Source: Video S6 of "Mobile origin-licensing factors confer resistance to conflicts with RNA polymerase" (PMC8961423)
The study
The authors rebuild yeast replication origin licensing from purified proteins on single DNA molecules and use TIRF microscopy to film what happens when a transcribing T7 RNA polymerase (RNAP) meets licensing factors. There are no cells.

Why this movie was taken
It looks at OCCM, a loading intermediate made of ORC, Cdc6, Cdt1 and one MCM helicase, trapped by using ATPγS instead of ATP. The DNA, about 21 kb, is held at one end and stretched by flow; it carries a T7 promoter, the origin ARS1 downstream of it, and five T7 terminators further on. Stalled RNAP is restarted by adding UTP. Four panels, left to right: RNAP (amber; probably Alexa Fluor 488, which bleaches faster than the other dyes), ORC (green, LD555), Cdt1-MCM (blue, LD655; dye on MCM), merge. The DNA is not visible and its direction is not marked. Printed clock 0.0 to 785.4 s, 120 frames, about 6.6 s apart. No scale bar.

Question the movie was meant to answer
Where are the RNAP, ORC and Cdt1-MCM signals over time, and does each persist, after transcription is restarted on DNA with terminators?

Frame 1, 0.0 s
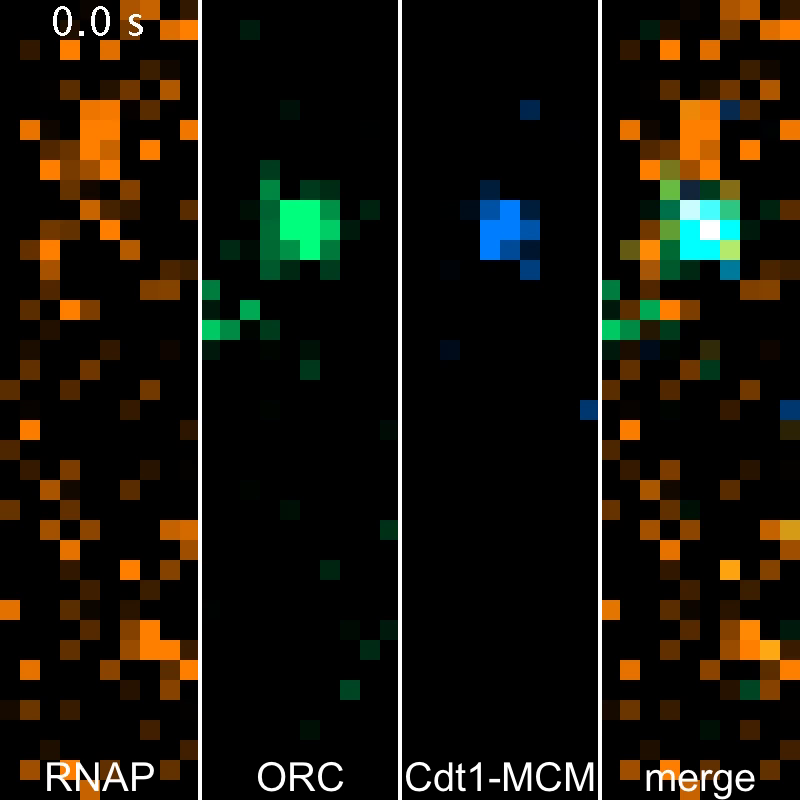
The system is origin licensing rebuilt on a single DNA molecule, with a transcribing polymerase about to be sent toward it. In licensing, ORC binds the origin, here ARS1, and Cdc6 joins it on the DNA. Together they recruit a Cdt1-bound MCM helicase, forming OCCM. From other work, ATP hydrolysis normally releases Cdc6 and Cdt1 and lets a second MCM load, giving a stable double hexamer. ATPγS blocks that progress, so the single MCM stays tied to ORC in an intermediate. T7 RNAP, paused upstream for lack of UTP, tracks along DNA as it makes RNA. The experiment asks whether it stops at OCCM, evicts it or pushes it, and what becomes of each protein near the terminators.

At the start, ORC and MCM form one compact, overlapping spot, as expected for OCCM, although co-localisation at this resolution cannot prove direct contact or show unlabelled Cdc6. RNAP probably is the separate cluster a few pixels away, roughly in line with the complex, so it has apparently not yet reached it. That gap fits a promoter upstream of ARS1, and suggests transcription will run from RNAP toward OCCM. The RNAP signal is weak against its background, so this assignment needs later frames.

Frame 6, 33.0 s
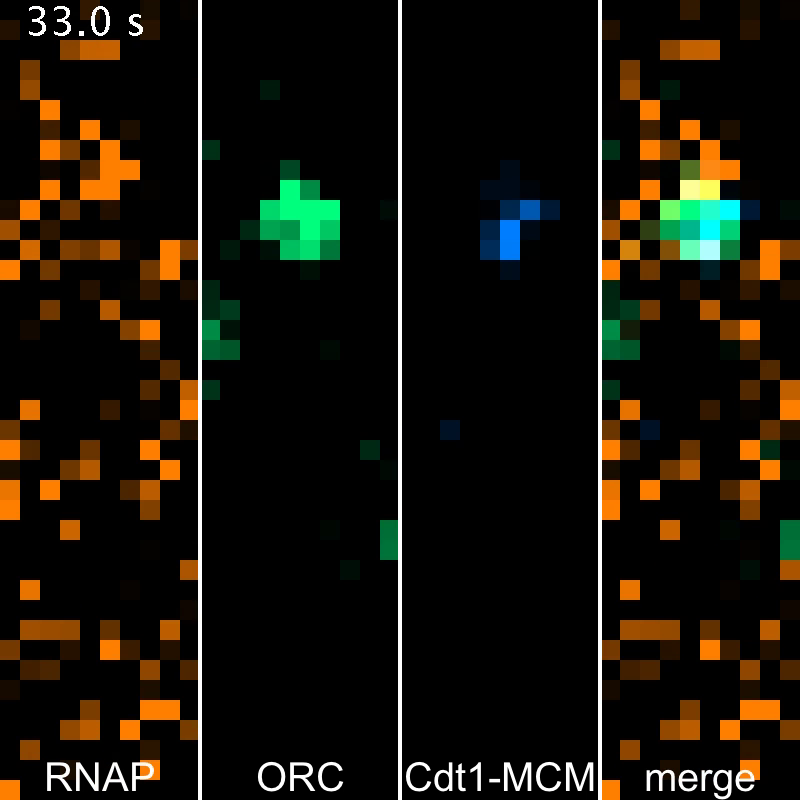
RNAP has probably restarted and is closing on OCCM. The cluster tentatively assigned to the polymerase recurs in most frames and shifts by roughly one to two pixels toward the complex, mostly late in the interval, so that its edge now overlaps the near side of the ORC spot. This strengthens the earlier assignment and the inferred direction of transcription. With UTP available, RNAP can resume RNA synthesis, and each nucleotide added moves it one base pair along the DNA. The background is strong enough that the exact start and speed cannot be read.

ORC has barely moved, so there is no sign yet that OCCM is being pushed; the gap narrows mainly because RNAP advances. Cdt1-MCM remains with ORC; it looks dimmer now, but it has flickered throughout, so this is not evidence of MCM loss. The overlap at this resolution means RNAP is near OCCM, not necessarily touching it. Whether it stalls, evicts or pushes the complex is still open.

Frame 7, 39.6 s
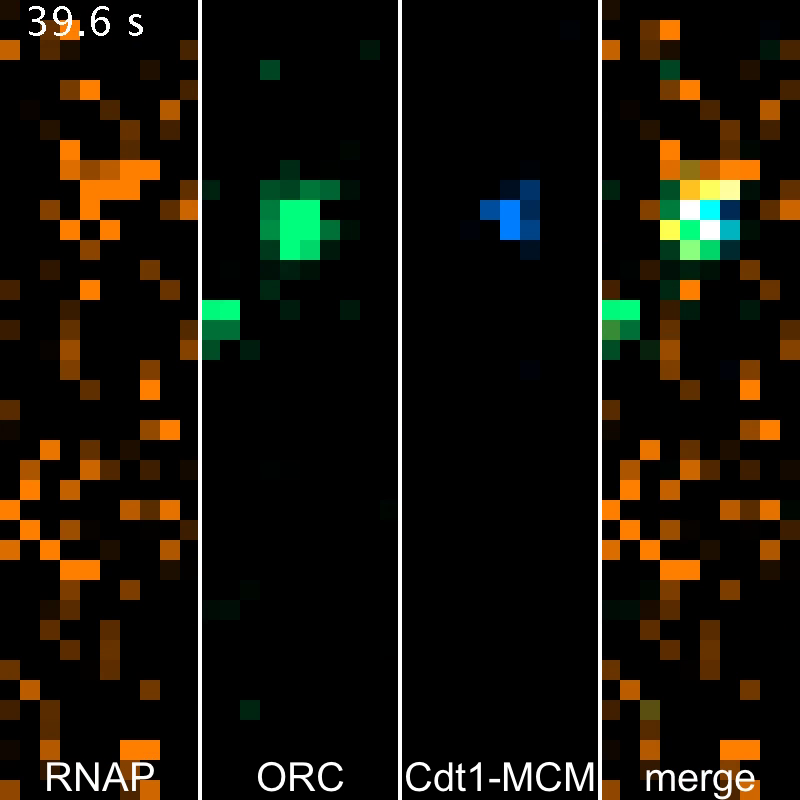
RNAP has probably reached the neighbourhood of OCCM, and the complex is still in place. The RNAP cluster moves about another pixel toward the origin complex, and its signal now extends into the ORC and Cdt1-MCM spot instead of only touching its near edge. The background is strong enough that a single frame of this overlap is provisional. A step of this size is plausible for active transcription: T7 RNAP typically covers tens to a few hundred base pairs per second in other work, though the missing scale bar prevents a speed measurement here.

ORC and Cdt1-MCM remain together at essentially the same position, their small changes in shape and brightness within the earlier flicker. So there is no sign yet of eviction or pushing. RNAP may be about to meet OCCM or already pressing against it, but this overlap cannot show contact. If RNAP pushes the complex, all three signals should next move together downstream.

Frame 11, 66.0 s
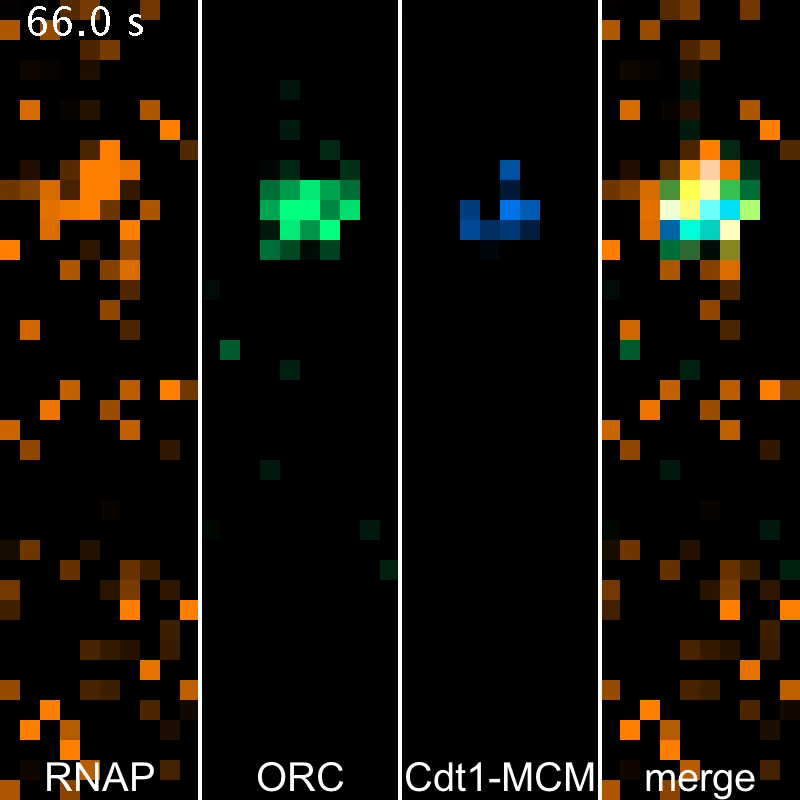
RNAP has closed further on OCCM and now overlaps it, without having driven it downstream. The polymerase cluster lies on the same side of the origin complex throughout this interval, still slightly behind ORC and Cdt1-MCM, and never appears beyond them. Its own advance here is within scatter. The gap has narrowed mainly because ORC and MCM together sit about a fifth of the ORC spot's width closer to RNAP than before. That is opposite to a push, and probably reflects movement of the tethered DNA; the weak ORC signal off to the side did not shift with them, so stage drift is less likely. Cdt1-MCM flickers but stays with ORC, so neither protein has been evicted.

This is not yet evidence for a roadblock. Since the start RNAP has advanced about half a spot width, clearly more than its scatter, so transcription has probably restarted. At that average pace these 26 s would add only about a quarter of a spot width, too little to tell steady transcription from a short pause against OCCM, with ORC and the helicase anchored at ARS1.

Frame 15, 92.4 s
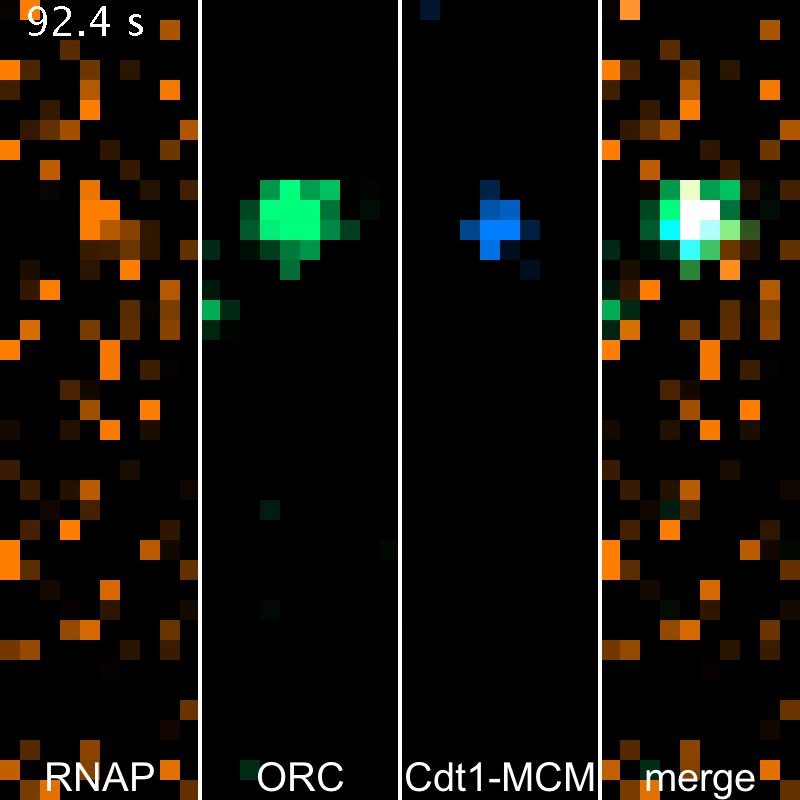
RNAP now lies almost on top of OCCM, having kept advancing, while the complex has hardly moved. The polymerase cluster coincides with ORC at 72.6 s, sits slightly back toward its original side for the next two frames, and overlaps the complex again at 92.4 s. Despite that swing, its average position is about a quarter of a spot width further downstream than in the previous interval, roughly what its average pace since the start predicts. RNAP has therefore probably not stalled on approach. It looks smaller and weaker in the last frame, which could be bleaching or background, so polymerase loss cannot be inferred.

ORC and Cdt1-MCM stay together in every frame and creep downstream by about a tenth of a spot width, within their earlier scatter. OCCM has therefore survived the arrival of RNAP. The remaining distance is now too small to resolve, so a stall against ORC and MCM gripping ARS1 and the start of a slow push are both open. Sustained displacement of all three signals would distinguish them.

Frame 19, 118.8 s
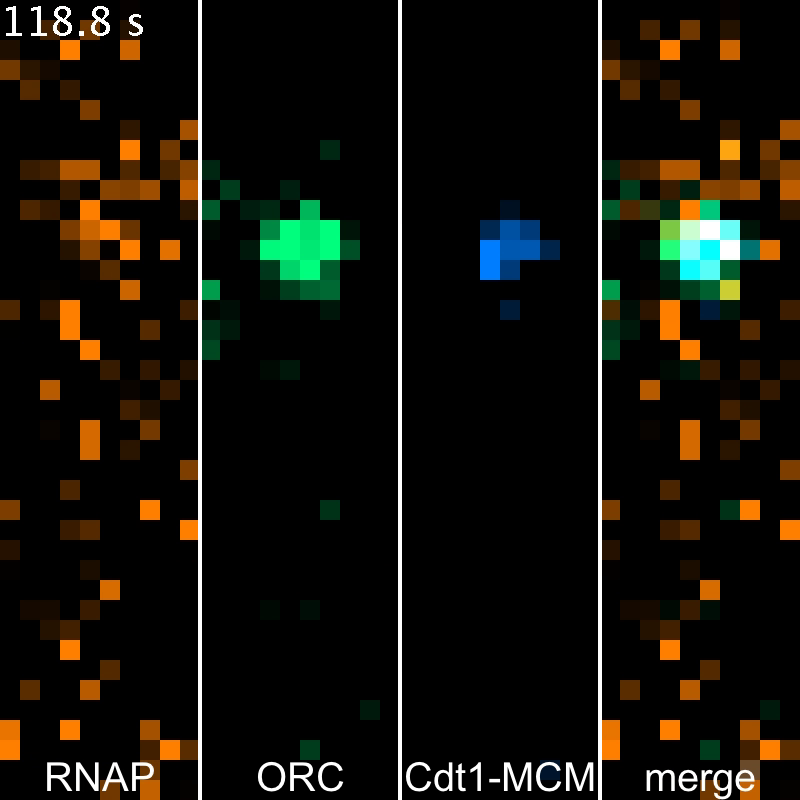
RNAP may be starting to push OCCM as one unit, though the evidence is still only suggestive. ORC and Cdt1-MCM hold nearly still until about 105.6 s. Both then shift downstream, mostly in the last step, ending about one to one and a half pixels from where they were at 92.4 s. RNAP follows by roughly a pixel and stays overlapped with their trailing side, the order expected if a transcribing polymerase drives the complex ahead of it. RNAP also reappears as a strong, compact cluster at 105.6 s, so its weakness at 92.4 s was not loss.

If this is pushing, ORC has been forced off its ARS1 sequence without letting go of DNA, sliding with MCM, whose ring probably encircles the duplex. The shift is barely above earlier scatter and rests largely on one frame, so movement of the tethered DNA or stage drift could also produce it. Neither protein has been evicted. Continued downstream travel of all three would favour pushing over a stall.

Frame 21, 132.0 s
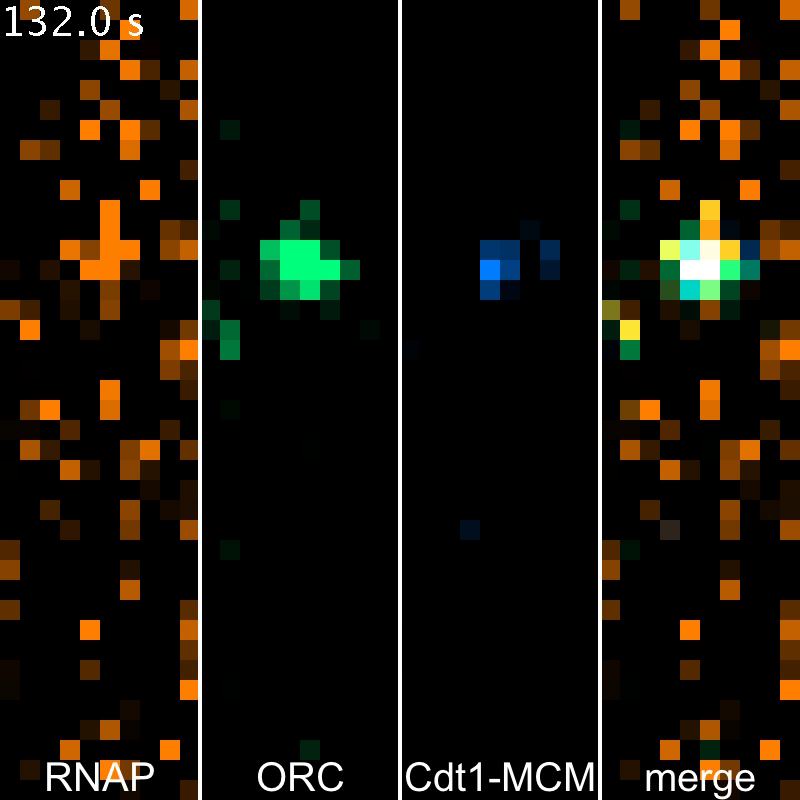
RNAP is now more likely to be pushing OCCM than merely stalled against it, because the complex has moved further downstream instead of returning. ORC holds its place at 125.4 s and then shifts by about a fifth of a spot width by 132.0 s, while Cdt1-MCM moves a similar distance over the two steps. RNAP advances by at least as much, ending as a compact cluster overlapping their trailing side. Added to the previous interval, the complex is a little over half a spot width from its 92.4 s position, which exceeds its earlier scatter.

ORC has probably been driven off ARS1 yet still grips DNA, sliding together with MCM, with force coming from RNA synthesis. The progress is uneven from frame to frame, but RNAP's average pace since the start has not visibly dropped on meeting the complex, so OCCM is not obviously a heavy load for it. MCM is dimmer at 132.0 s but was strong one frame earlier, so this is flicker, not loss. Common motion of the tethered DNA still cannot be excluded; continued one-way travel would make it less likely.

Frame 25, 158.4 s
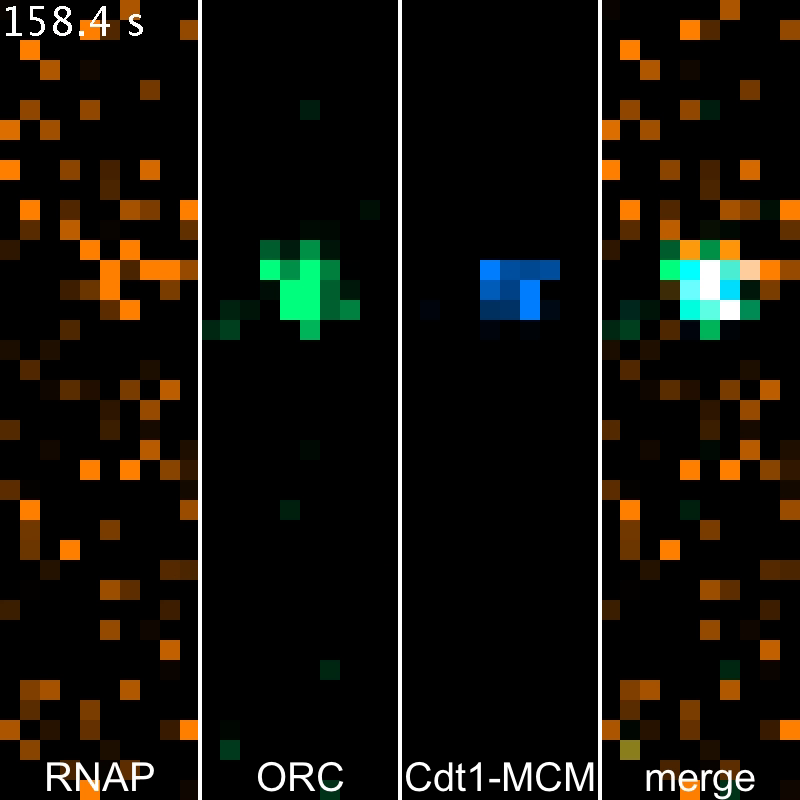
RNAP is still probably driving OCCM downstream, because all three signals keep moving the same way. ORC advances about one pixel in small steps, with little movement between 145.2 and 151.8 s. Cdt1-MCM covers a similar distance, and RNAP follows by about as much, overlapping the complex with its average position slightly behind. Together with the earlier shifts, ORC and MCM are now about three pixels from their 92.4 s position, without a lasting reversal, which is hard to explain by scatter.

A faint spot beside the complex in the ORC channel, possibly ORC stuck to the surface, does not shift downstream, so stage drift is less likely; a change in DNA extension remains possible. ORC has therefore probably left ARS1 while still holding DNA, directly or through its link to MCM. MCM has brightened again, supporting flicker over loss at 132.0 s. RNAP looks ragged at 158.4 s, but its background makes that uninformative about release.

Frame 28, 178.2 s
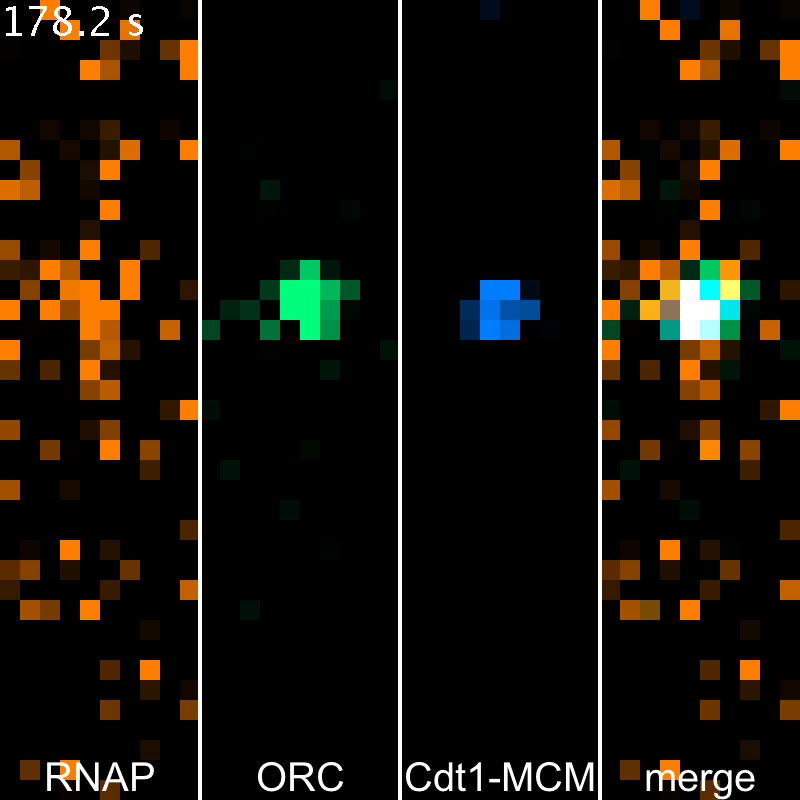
RNAP probably continues to drive OCCM downstream, slowly. ORC and Cdt1-MCM barely move until 165.0 s, then both advance, ending roughly half a pixel to one pixel further on, with most of the gain by 171.6 s. RNAP advances about a pixel or slightly more over the same step, so all three again move together. The faint spot beside the complex, probably surface-stuck ORC, stays put, which again argues against stage drift.

RNAP no longer clearly trails: it overlaps the complex and at 178.2 s stretches raggedly past its leading side. That tail is comparable to the background, so it is not evidence that polymerase has passed OCCM. If RNAP had bypassed or dislodged the complex, ORC and MCM should have stayed behind or vanished; instead both remain compact and together. The sliding unit therefore probably still holds DNA, and nothing yet suggests that RNAP has terminated.

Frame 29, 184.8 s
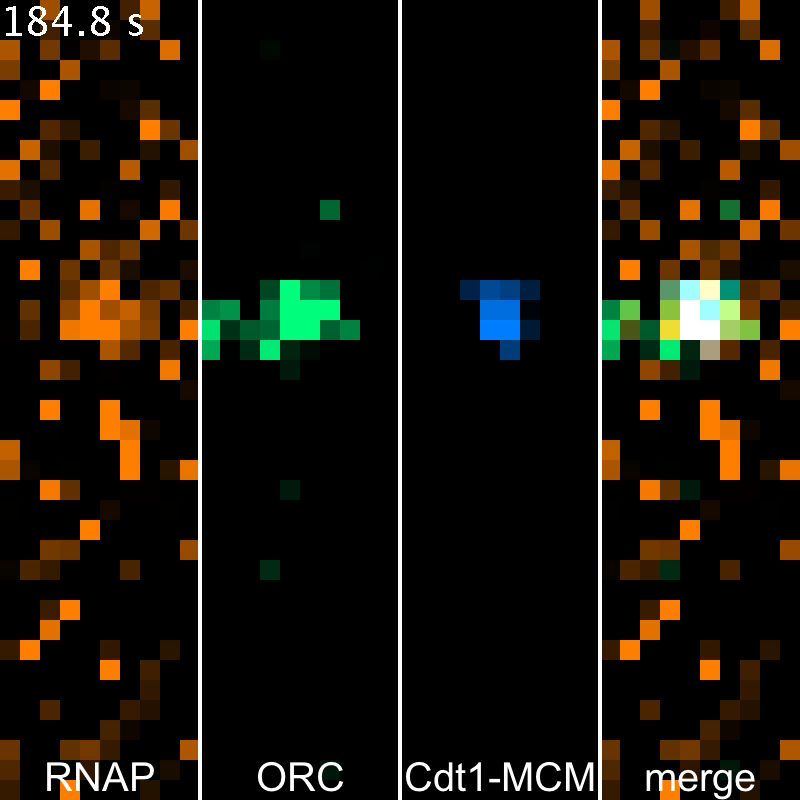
RNAP probably keeps pushing OCCM through this step, with no sign of a pause. ORC and Cdt1-MCM both shift downstream again, together, by about a tenth of a spot width, and RNAP moves with them. One such step is close to scatter, but it is at least as long as the average step of the push so far.

RNAP is again a compact cluster overlapping ORC and MCM. The ragged extension past their leading side is gone, which supports reading it as background, not bypass, and gives no sign of termination.

The neighbouring ORC signal, off to the side of the complex, has brightened. The main ORC spot has not dimmed and MCM stays with it, so this is probably blinking of surface-stuck ORC or another molecule arriving, not ORC leaving OCCM. Its brightness varies but its position along the travel direction has not, so it still argues against stage drift.

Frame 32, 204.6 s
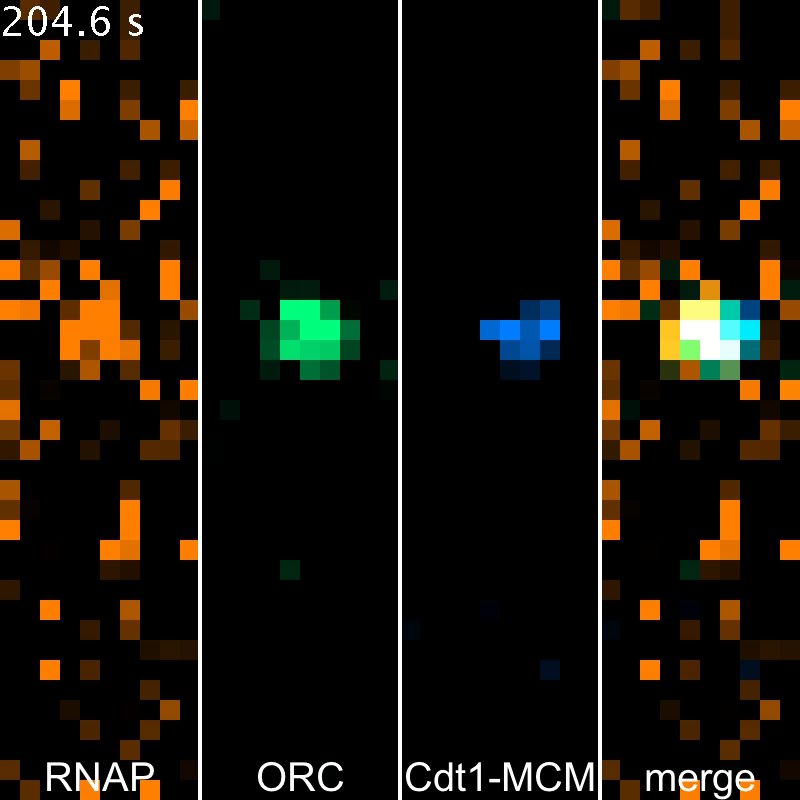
RNAP probably continues to push OCCM downstream at much the same pace. ORC advances by about a fifth of a spot width in small steps spread over the interval, Cdt1-MCM covers a similar distance, and RNAP ends roughly as far along, still overlapping them. This continued one-way travel favours ORC and MCM sliding as a unit, off ARS1 but still holding DNA, over a stalled encounter.

RNAP is hard to separate from background at 191.4 and 198.0 s, then reappears as a strong, compact cluster at 204.6 s. That return makes termination and release during the gap unlikely; the weak frames probably reflect dye flicker or noise.

The neighbouring ORC signal holds its position along the travel axis through 198.0 s while the complex moves, again arguing against stage drift, and is gone by 204.6 s. It probably bleached, blinked or dissociated. The main ORC spot persists with MCM, so this is not loss of ORC from OCCM.

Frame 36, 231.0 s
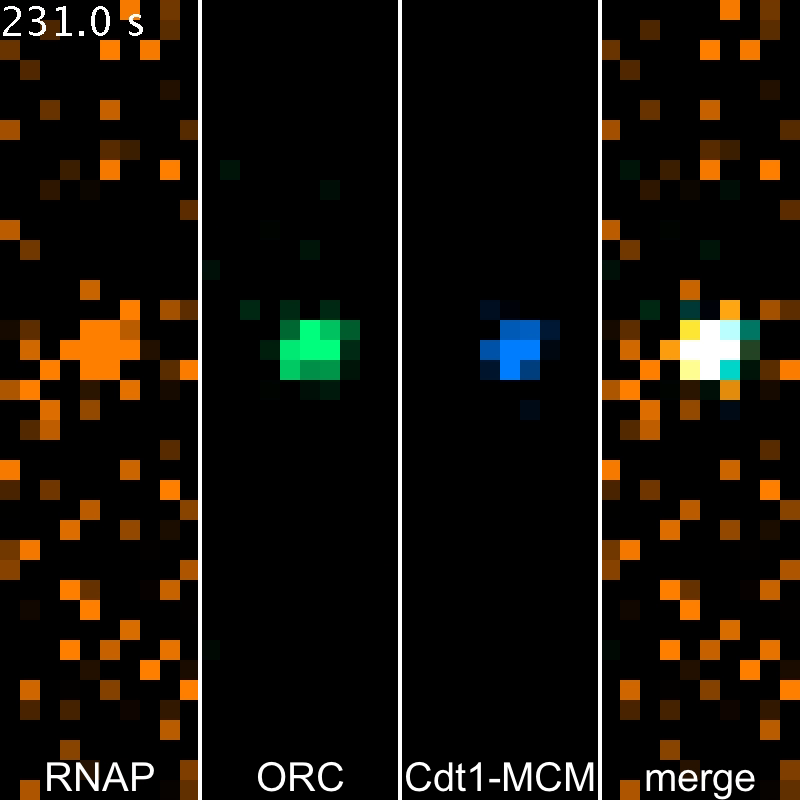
RNAP is probably still moving OCCM downstream, but in an uneven rhythm: the complex nearly stalls, then advances. ORC and Cdt1-MCM show no lasting shift through 224.4 s, only back-and-forth movement of under half a pixel, and then both move on by about half a pixel to one pixel by 231.0 s. RNAP lies over them again at that point, so the three signals remain one unit. A stall followed by a step would fit a polymerase working against a load that grips DNA, though the step rests on one frame. The neighbouring ORC signal stays absent, so stage drift can no longer be checked against it here.

RNAP is hard to separate from background at 217.8 s and ragged at 224.4 s, then returns as a strong, compact cluster on the complex. This repeats the earlier fading and recovery, so dye flicker or noise is likelier than release and replacement. Nothing yet indicates termination, and neither ORC nor MCM has been lost.

